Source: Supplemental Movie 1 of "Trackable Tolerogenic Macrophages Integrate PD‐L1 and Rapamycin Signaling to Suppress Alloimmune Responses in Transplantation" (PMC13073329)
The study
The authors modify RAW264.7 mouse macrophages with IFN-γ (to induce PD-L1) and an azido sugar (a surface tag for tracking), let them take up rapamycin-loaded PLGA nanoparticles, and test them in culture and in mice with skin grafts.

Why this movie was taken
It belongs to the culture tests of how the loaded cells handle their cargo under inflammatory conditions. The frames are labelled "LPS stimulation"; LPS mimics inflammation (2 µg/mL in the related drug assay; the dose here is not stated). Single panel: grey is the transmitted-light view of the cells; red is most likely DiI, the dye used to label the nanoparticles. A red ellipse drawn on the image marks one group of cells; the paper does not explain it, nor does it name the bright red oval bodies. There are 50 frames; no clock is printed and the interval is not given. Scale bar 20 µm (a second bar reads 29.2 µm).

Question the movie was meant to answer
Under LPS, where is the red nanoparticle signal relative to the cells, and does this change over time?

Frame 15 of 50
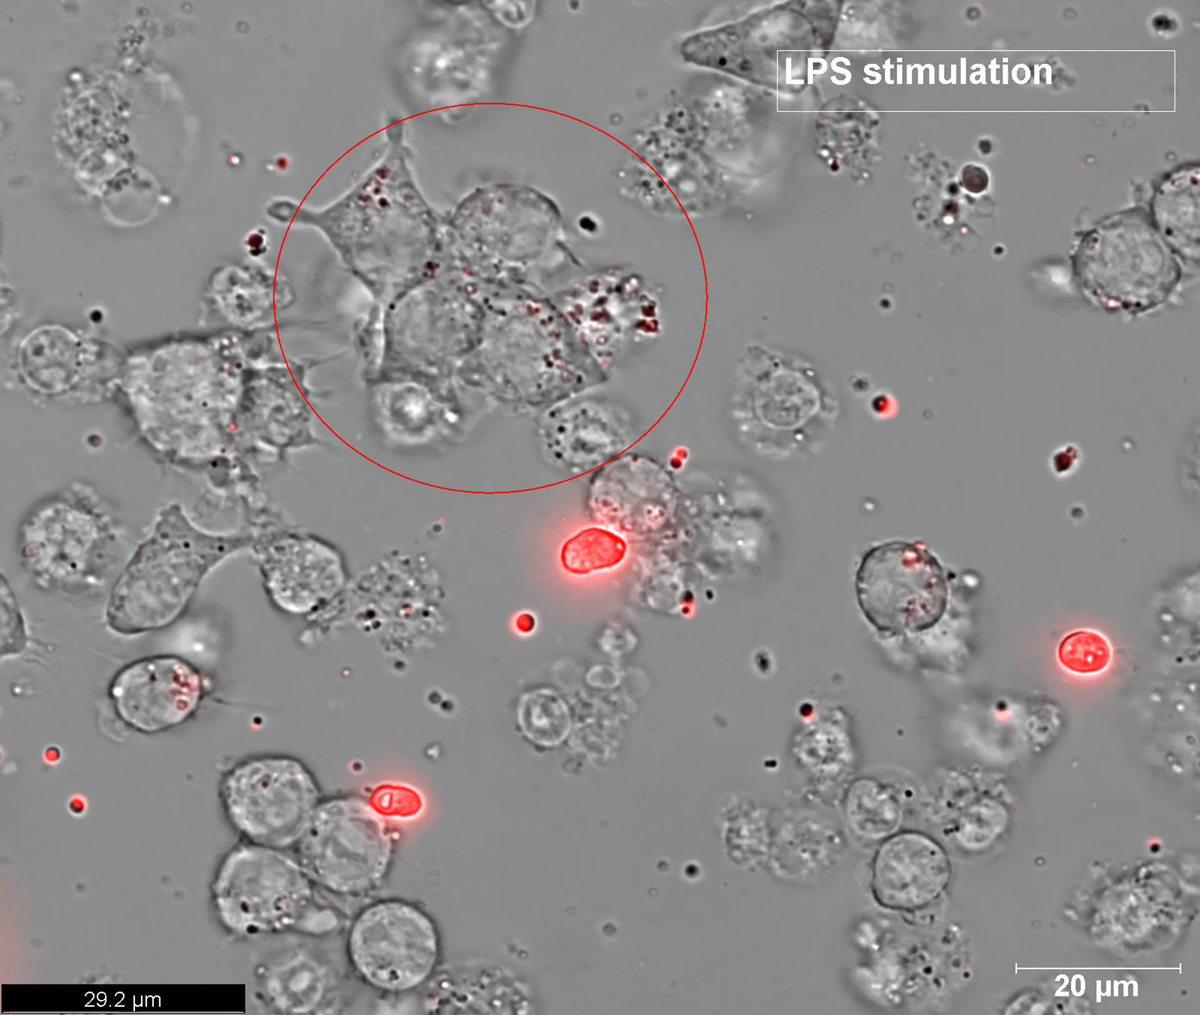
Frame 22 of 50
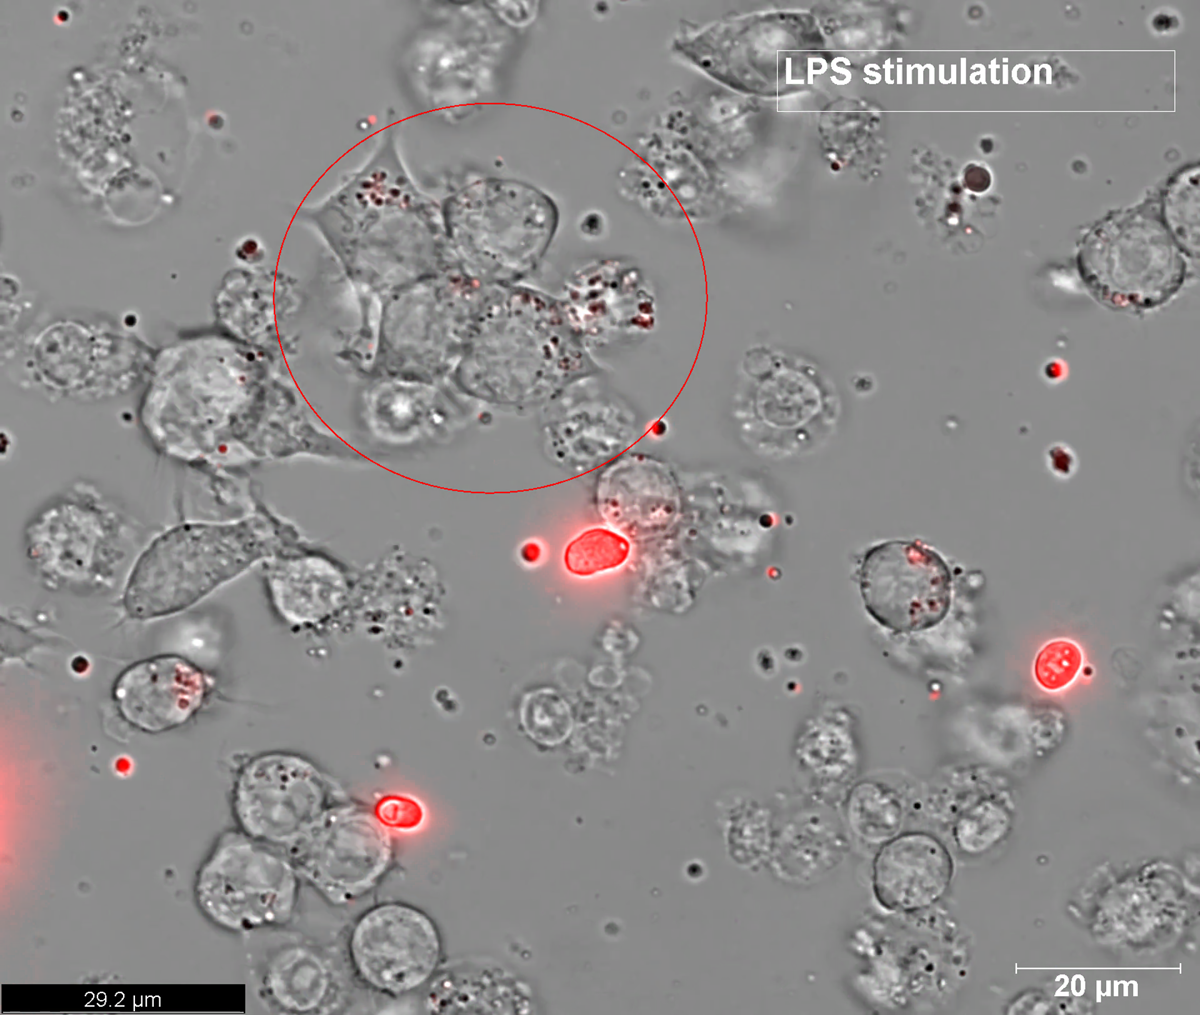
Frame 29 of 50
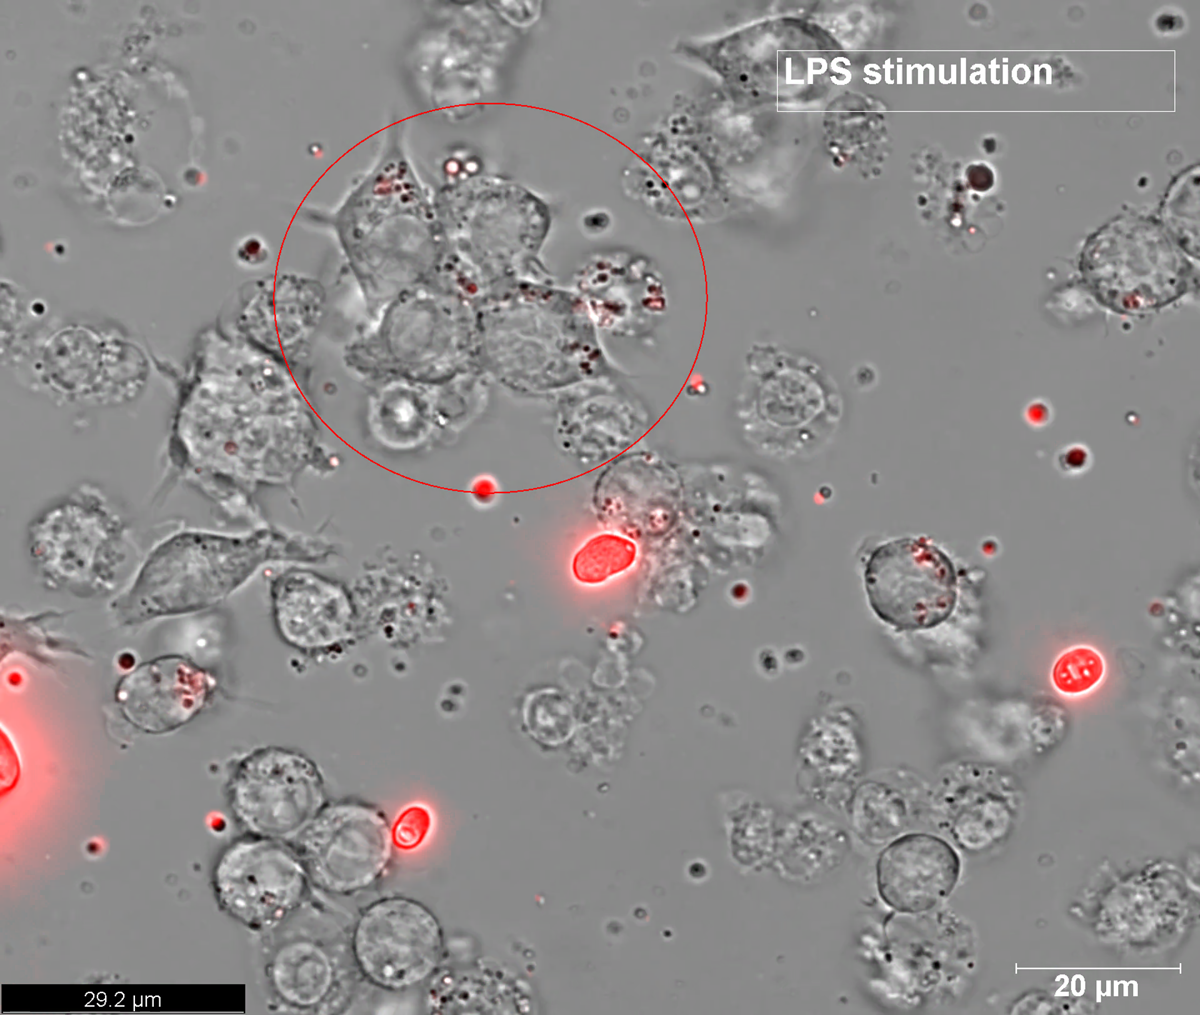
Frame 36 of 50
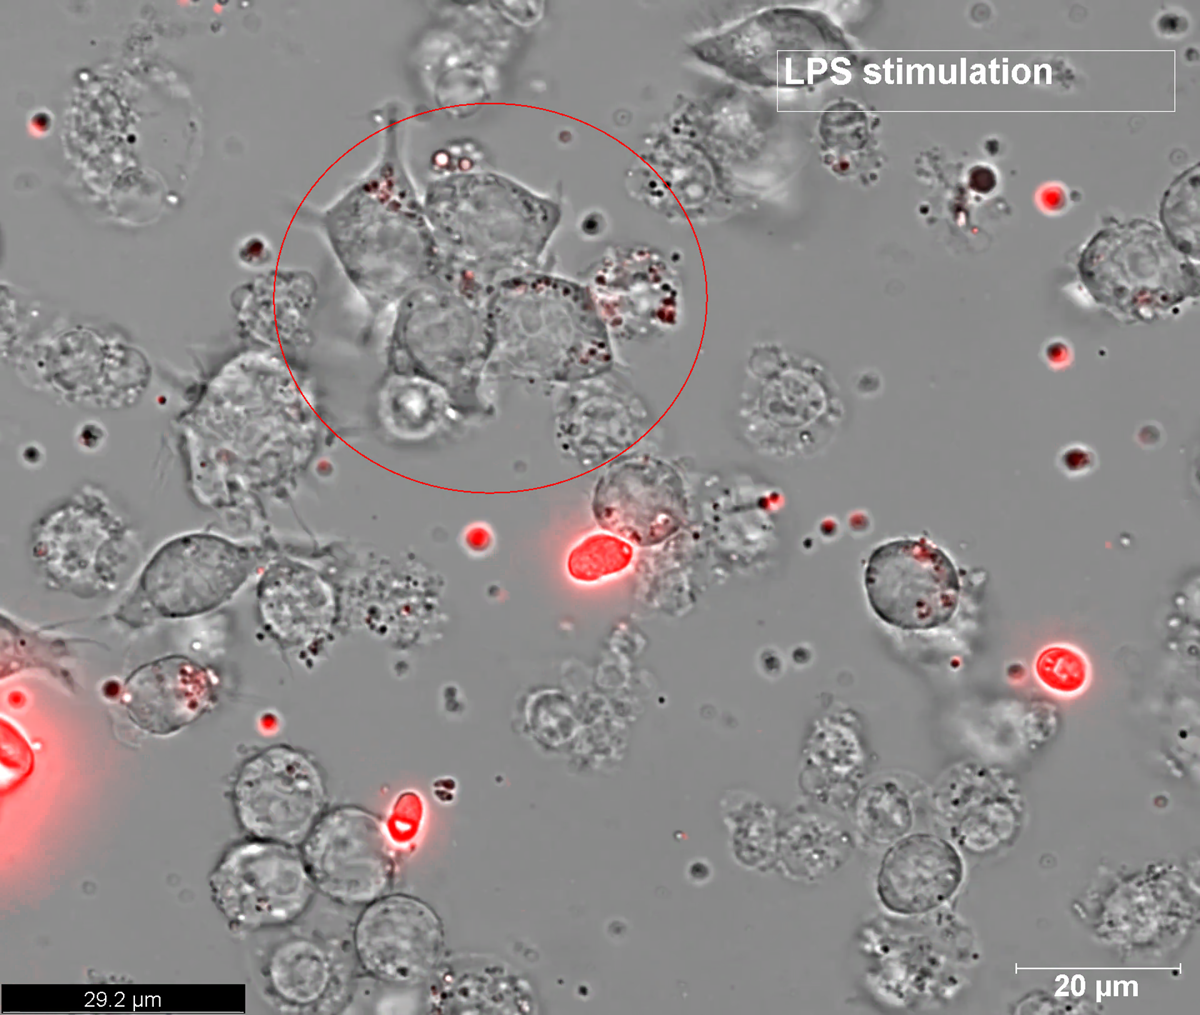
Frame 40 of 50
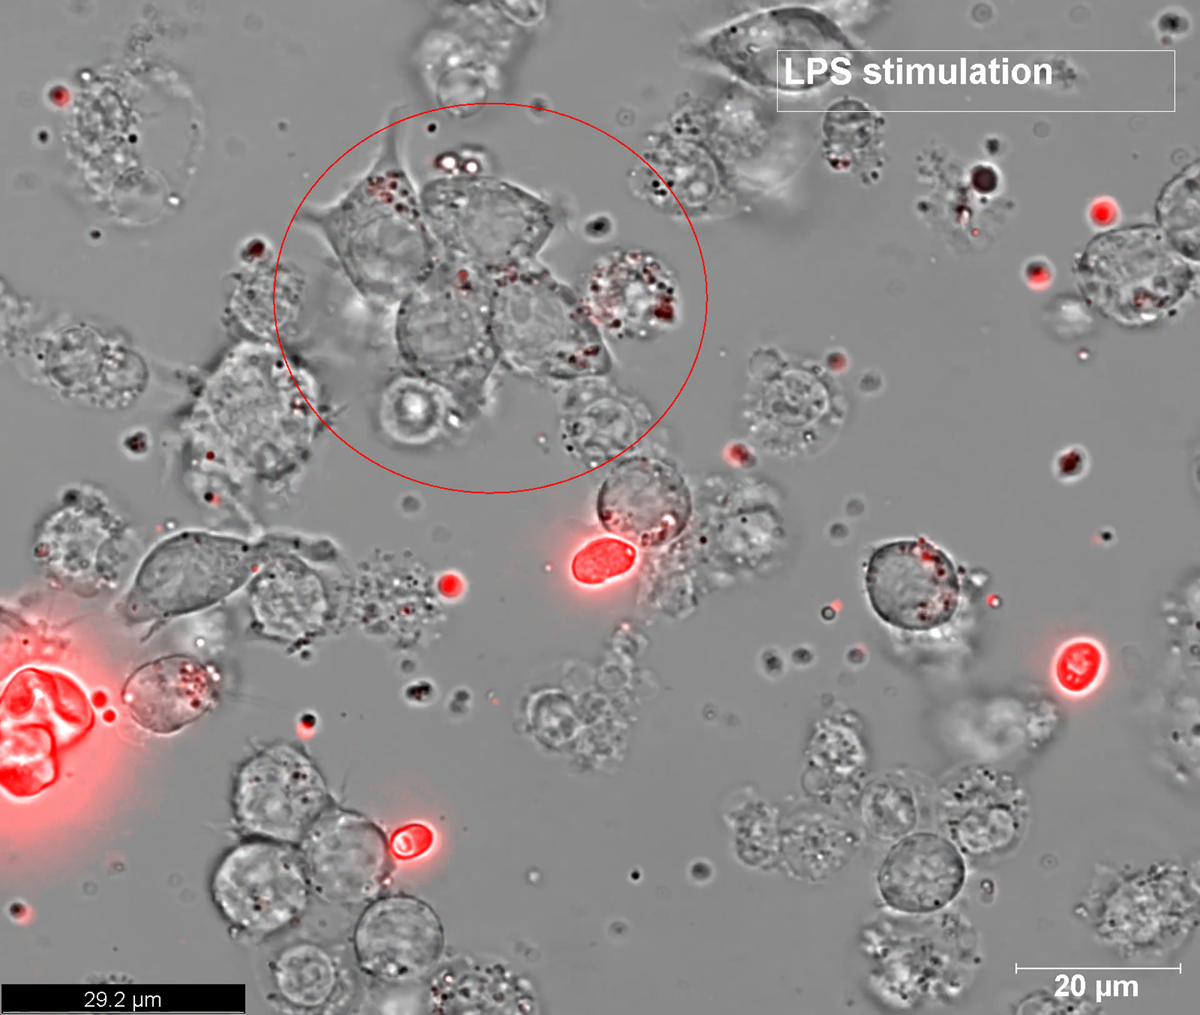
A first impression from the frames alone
Labelled spherules gather and persist at one edge of a single macrophage. Seen: faint label lies over this side of the cell by about frame 14. A blurred body lies just outside the edge in frame 15, two sharp spherules sit there by about frames 28-31, and about three remain at frame 50, while most free spherules come and go. Inference: settling into focus followed by surface capture is simplest. Expulsion of vesicles or exocytosis of undigested cargo is possible because label lay over the same side first, and it would be the movie's best release candidate. No exit is visible.

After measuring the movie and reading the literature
Dye-labelled bodies collect on one macrophage's edge
In one macrophage, a small clump of dye-labelled bodies comes into focus at the rim and stays there; attachment from outside is the simplest reading, but where the bodies came from is untested and release from above the focal plane cannot be ruled out.

What cannot be settled comes first: no z-stack or outside-only quencher exists, so the source of these bodies is untested.

The event is real, but it is one cluster on one cell. Movies S2 and S3 are the red and transmitted channels of the same field. For thirteen frames the target cell shows almost no in-plane red. At frame 14 a faint, blurred patch appears over its upper left side, and at frame 15 a grey haze lies just outside the membrane. The red then shifts about 6.6 um, from over the cell to beyond its edge. At frame 28 two bodies are sharp. About five or six are present in frames 33-44 and three at frame 50. A free body passes close by and leaves.

The paper says such time-lapse 'confirmed dynamic release' under LPS. Some measurements lean that way. The label moves outward, and red over the cell falls from 3,168 to 299 as edge red rises. A loaded group to the right also loses about 12% while the edge gains. Yet a generous sum of in-plane label over this cell covers at most about 28% of the edge gain, the target held almost none before frame 14, and no exit is visible. The edge bodies are dimmer than most free ones, although their total red overlaps the low end. Body size does not decide the matter.

The untreated control offers a partial comparison: three of three hand-picked labelled bodies remain at or near cell edges from frame 1 to 50. Edge-held bodies are therefore not specific to LPS. Those bodies were there from the start, so they do not show how such bodies arrive, and the control was not screened for arrivals.

I favour a clump that lay on or landed on the upper surface, moved to the edge, came into focus and stayed attached, at about 70%. This is inferred; no fall is seen. Release by this cell is about 15%, shedding by a neighbour followed by attachment about 10%, and focus drift alone about 5%. Debris does sharpen during the movie, but drift alone does not explain the sideways shift.

Macrophages holding particles on their surface is established (PMC7948798). Fig. 3 of the source does not show this event, and Fig. S12 could not be opened. The value here is a caution: label beside a cell in this movie should not be counted as release without depth information.

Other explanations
1. Expulsion or exocytosis by this cell, from above or below the plane: about 15%. For: label lies over the cell first and moves outward; cell ROI red falls as edge red rises. Against: almost no in-plane label before f14; in-plane label covers at most about 28% of the gain; no exit seen. Size does not decide it: the bodies look micron-sized, but so may a compartment packed with 230 nm particles, and intracellular puncta were not measured.
2. Shedding by a neighbour or dying cell, then attachment here: about 10%. For: the right-hand loaded group loses about 12% of its red from f13 to f31; granular debris is in view. Against: no body is traced from it, its red partly recovers, and the upper-left loaded neighbour rises (13,989 to 32,040; some of that rise may be passing bodies or focus).
3. Focus drift alone revealing a clump already there: about 5%. For: sharpness of static debris rises from 10.9 to 18.1. Against: three other static regions show no step at f14 or f28, sampled every fourth frame; refocusing alone does not give the sideways shift.
4. Compression or channel artefact: below 1%; both channels show the bodies for 23 frames.

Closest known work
Nearest opened: PMC7948798 (passages read): macrophages hold and wrap opsonised red cells by ruffles, cups and sinking, followed by z-stacks; it cites ruffle and filopodium capture of particles. Same: external particles bind and stay on a macrophage. Different: opsonised red cells against DiI-labelled bodies, and z-resolved evidence, absent here. Left as new: nothing of mechanism, only one further unproven example.
PMC10937934 (passages read): fibroblasts sense diamonds and latex beads; latex mostly not taken up. Different cell and particle.
Not opened, search opening only: PMC8895114, vesicle-mediated exocytosis and re-entry of nanoparticles, nearest to the release rival; PMC6935858, vomocytosis, yeast cargo; PMC8399891, DiI label stable on PLGA in model media.

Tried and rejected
The free-body tracker locked onto the ellipse line; discarded, so the f22-26 passage is by eye. Edge sums at f23 (23,695) and f25 include or may include a passing body and are not used. The 1.71 um profile width is set by 1-px rings and is approximate. An attempt at a mass balance is inconclusive: display values clip to zero, boxes overlap, and the cell ROI also rises late (to 3,528 at f48), for a cause not determined. A check that defocus hides red was mixed: two grey blurred bodies read 101 and 4,249. Counts of free dark bodies (4-16 per frame) show no clear rise, so no release trend is claimed. Whole-field red rises (3.35 to 7.62); a very bright body entering at the left is the visible cause.

